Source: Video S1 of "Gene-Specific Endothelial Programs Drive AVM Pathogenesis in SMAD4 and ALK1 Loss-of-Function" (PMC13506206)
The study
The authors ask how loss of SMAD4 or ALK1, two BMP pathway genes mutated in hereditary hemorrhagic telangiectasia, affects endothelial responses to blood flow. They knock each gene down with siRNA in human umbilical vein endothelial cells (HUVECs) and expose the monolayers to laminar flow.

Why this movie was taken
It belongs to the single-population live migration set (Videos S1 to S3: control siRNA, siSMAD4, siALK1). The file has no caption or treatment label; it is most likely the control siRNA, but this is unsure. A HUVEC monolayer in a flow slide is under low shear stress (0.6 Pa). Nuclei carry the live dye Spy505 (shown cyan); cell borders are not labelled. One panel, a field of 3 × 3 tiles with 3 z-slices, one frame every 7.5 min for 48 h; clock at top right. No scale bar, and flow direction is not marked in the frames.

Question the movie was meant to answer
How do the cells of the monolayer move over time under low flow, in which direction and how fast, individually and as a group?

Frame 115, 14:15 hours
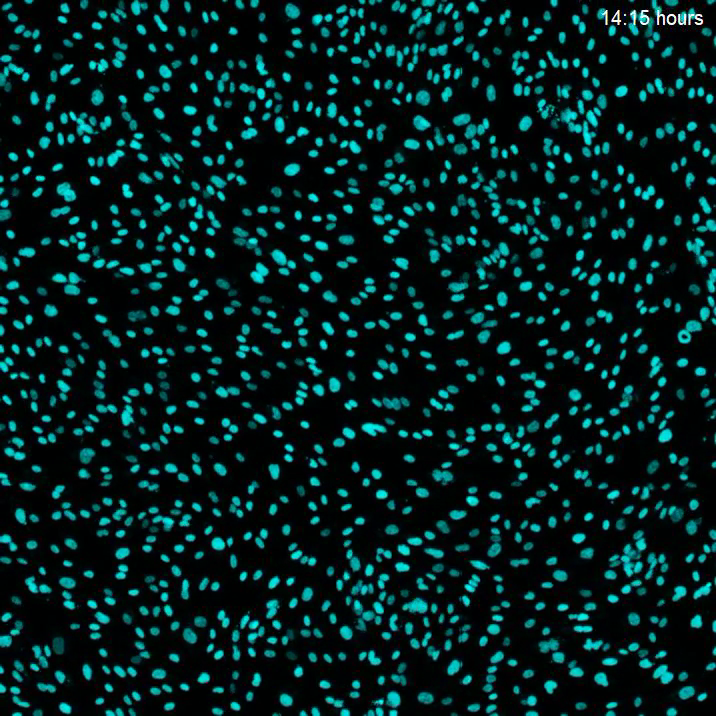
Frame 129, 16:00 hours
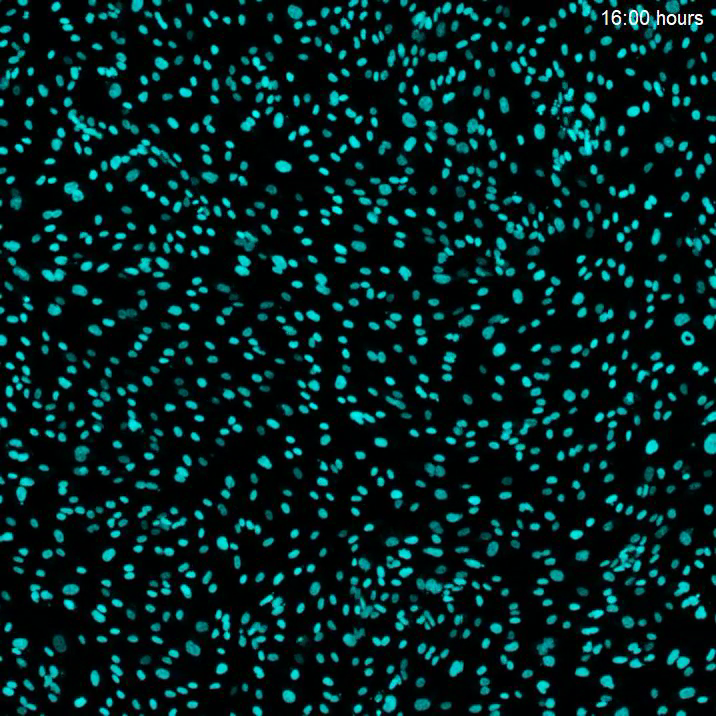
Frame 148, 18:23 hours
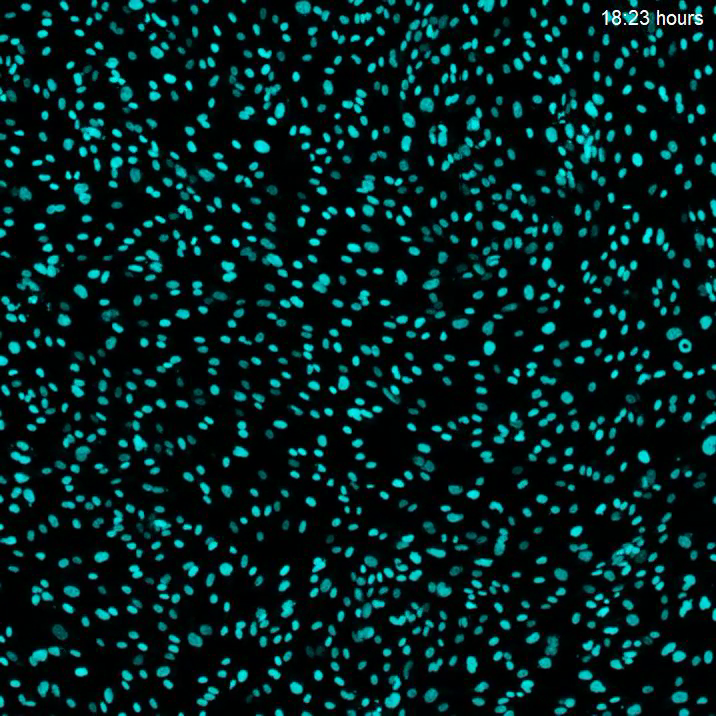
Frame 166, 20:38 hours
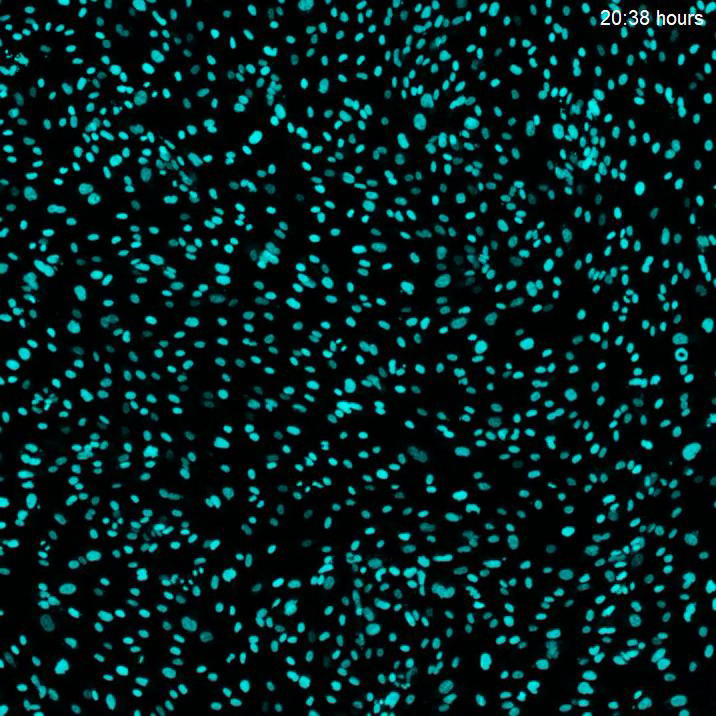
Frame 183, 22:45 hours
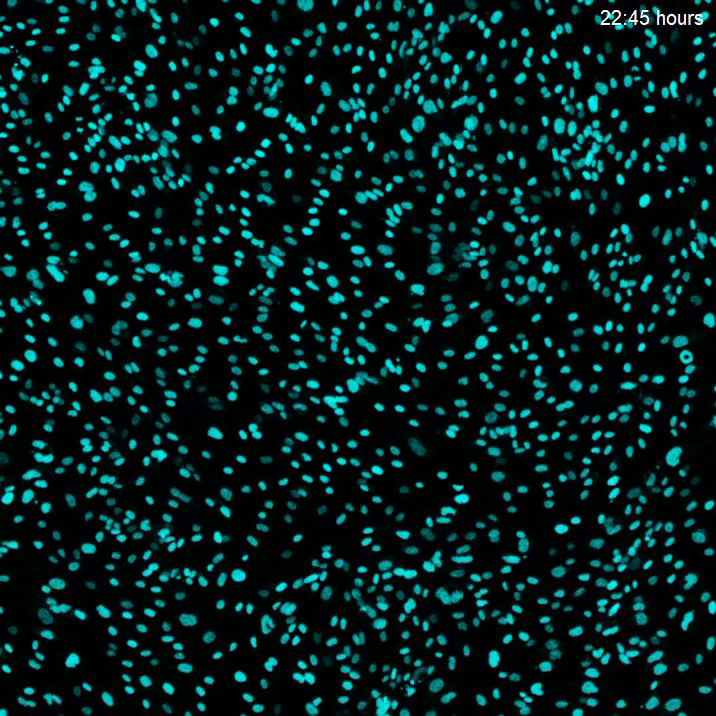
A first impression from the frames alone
The rightward drift seems to pass through the layer from its lower part to its upper part. The shared drift is not switched on and off evenly. The notes place it first in the lower left (14:15) and then fastest low in the layer (16:00-18:23). It is nearly everywhere by 20:38, most evident in the upper left and absent from the lower left by 30:38, and almost confined to the upper half by 34:00. Uniform shear acting on equal cells should give the same timing everywhere. A zone of movement that shifts across the drift axis over about 20 h would fit mechanical recruitment of neighbours, a slow signal, or a gradient in density or shear across the channel. This links separate regional notes; the wave itself is an inference and could be two or three unrelated regional fluctuations.

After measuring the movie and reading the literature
Shared drift is uneven; no wave is demonstrated
In one sheet of vessel-lining cells under gentle flow, a weak shared rightward drift is stronger low in the field early on and stronger high in the field later, but the timing gives no evidence that it travels upward as a wave.

Endothelial cells under low flow move about with only a faint shared direction. Tracking about 1,300 nuclei per frame shows a rightward drift that rises after about 10 h, reaches 1.6 px/h at 16-20 h against a mean cell speed of 5.5, and has gone by about 40 h.

The first reader saw this drift pass from the lower to the upper layer over about 20 h. The regional notes are partly right. At 15-19 h the lower half drifts faster, 2.08 against 1.10 px/h; only 1 of 6 upper bands exceeds the median (p 0.015). At 28-34 h the order is reversed, 0.07 against 0.99, with 42 of 48 upper blocks moving right and 25 of 48 lower blocks; but 4 of 6 bands and p 0.056 make this borderline. At 34-40 h it is not established.

The wave is not supported. Onset does not start low: half-rise is 10.1, 12.7 and 13.3 h from top to bottom with overlapping intervals. Twelve bands show no order in rise, peak or decay. A travel index lies within its shuffle null (p 0.34). The test detects an injected 20 h wave of 2 px/h in 98% of trials, 75% at 1.5 and 30% at 1, so a weak or quick wave is untested. Against my reading, a coarse centroid and a half-field lag do put the bottom earlier, and a common time course explains only 30% of the variance here. Nor is the earlier ending below secure: the difference is 13-14 h with an interval including zero.

None of the five companion movies shows an upward passage; all lie within the null. s010 has the same episode with its bands in step.

I favour one uneven episode in a patchy confluent sheet. What makes it uneven is untested: density gives no consistent link, wall position is unknown, and a late step lies at the y=477 tile seam, although the contrast remains without those bands. There is one field per condition.

The source paper reports the field-wide part as a mean over six experiments. Its Fig 4 and S4 images were not provided; the supplement holds only blots. By elimination the movie is more likely siALK1 than control (inference). Velocity patches in confluent sheets are known; known velocity waves start at a free front. What remains is a modest regional contrast in one field.

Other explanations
1. Upward recruitment or slow signal (reader), about 10%. For: centroid slope and 2 h half-field lag; speed contrast reverses from early to late. Against: no onset order, index inside null; an upward 20 h wave at 2 px/h would be seen in 98% of trials, at 1.5 in 75%. Weaker or faster waves remain possible.

2. Fixed cross-channel gradient in shear or wall distance, about 12%. For: lower third differs in both phases. Against: not monotonic with height, not in s010, other pattern in s011. Wall positions unknown; untested.

3. Local density, about 6%. rho with vx -0.03, -0.11, then 0.30 (p 0.02, uncorrected) at 28-40 h; sign differs between movies.

4. Tile, stage or tracking artefact, about 7%. For: late step at y=477 is -1.56 px/h, at the 95th percentile (1.55) of steps anywhere, and -1.27 at 34-40 h (95th percentile 1.29). Against: the contrast stays without the bands at the seam (28-34 h: 0.99 against 0.20; 34-40 h: 0.54 against -0.09); the bottom tile row does not move rigidly; optical flow agrees with tracking, r 0.91.

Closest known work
Nearest, opened: PMC13506206 (source): same experiment, transient population reversal in the field mean. Left as new: only a position-dependent speed contrast in one field.
PMC11741317 (preprint, opened at passages): same population account.
PMC7075903 (opened at passages): confluent epithelial sheets have velocity correlations over many cell sizes from uncoordinated motility plus elasticity; same kind, but no flow.
PMC13731646 (opened at passages): kymographs of endothelial migration against flow with imposed shear gradients; differs in device and cells.
PMC5990758 (opened at passages): true velocity waves travelling back from a free front; here no front, no wave found.
PMC13535327 (opened at passages): HUVEC velocity under flow; nothing on regional timing in those passages.
PMC4109844 (not opened; listing only): propagating waves of directionality in migrating monolayers.

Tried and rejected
Dropped from my first draft: onset "at about the same time" as a positive finding (intervals too wide), decay "about 12 hours sooner" (CI includes zero), and "excluded" for the 20 h wave in general (power falls to 0.30 at 1 px/h). Half-field lag 2 h not kept, as thirds give 0 h. Mosaic movies, first judged by eye, were then tested. No large swirl is claimed.

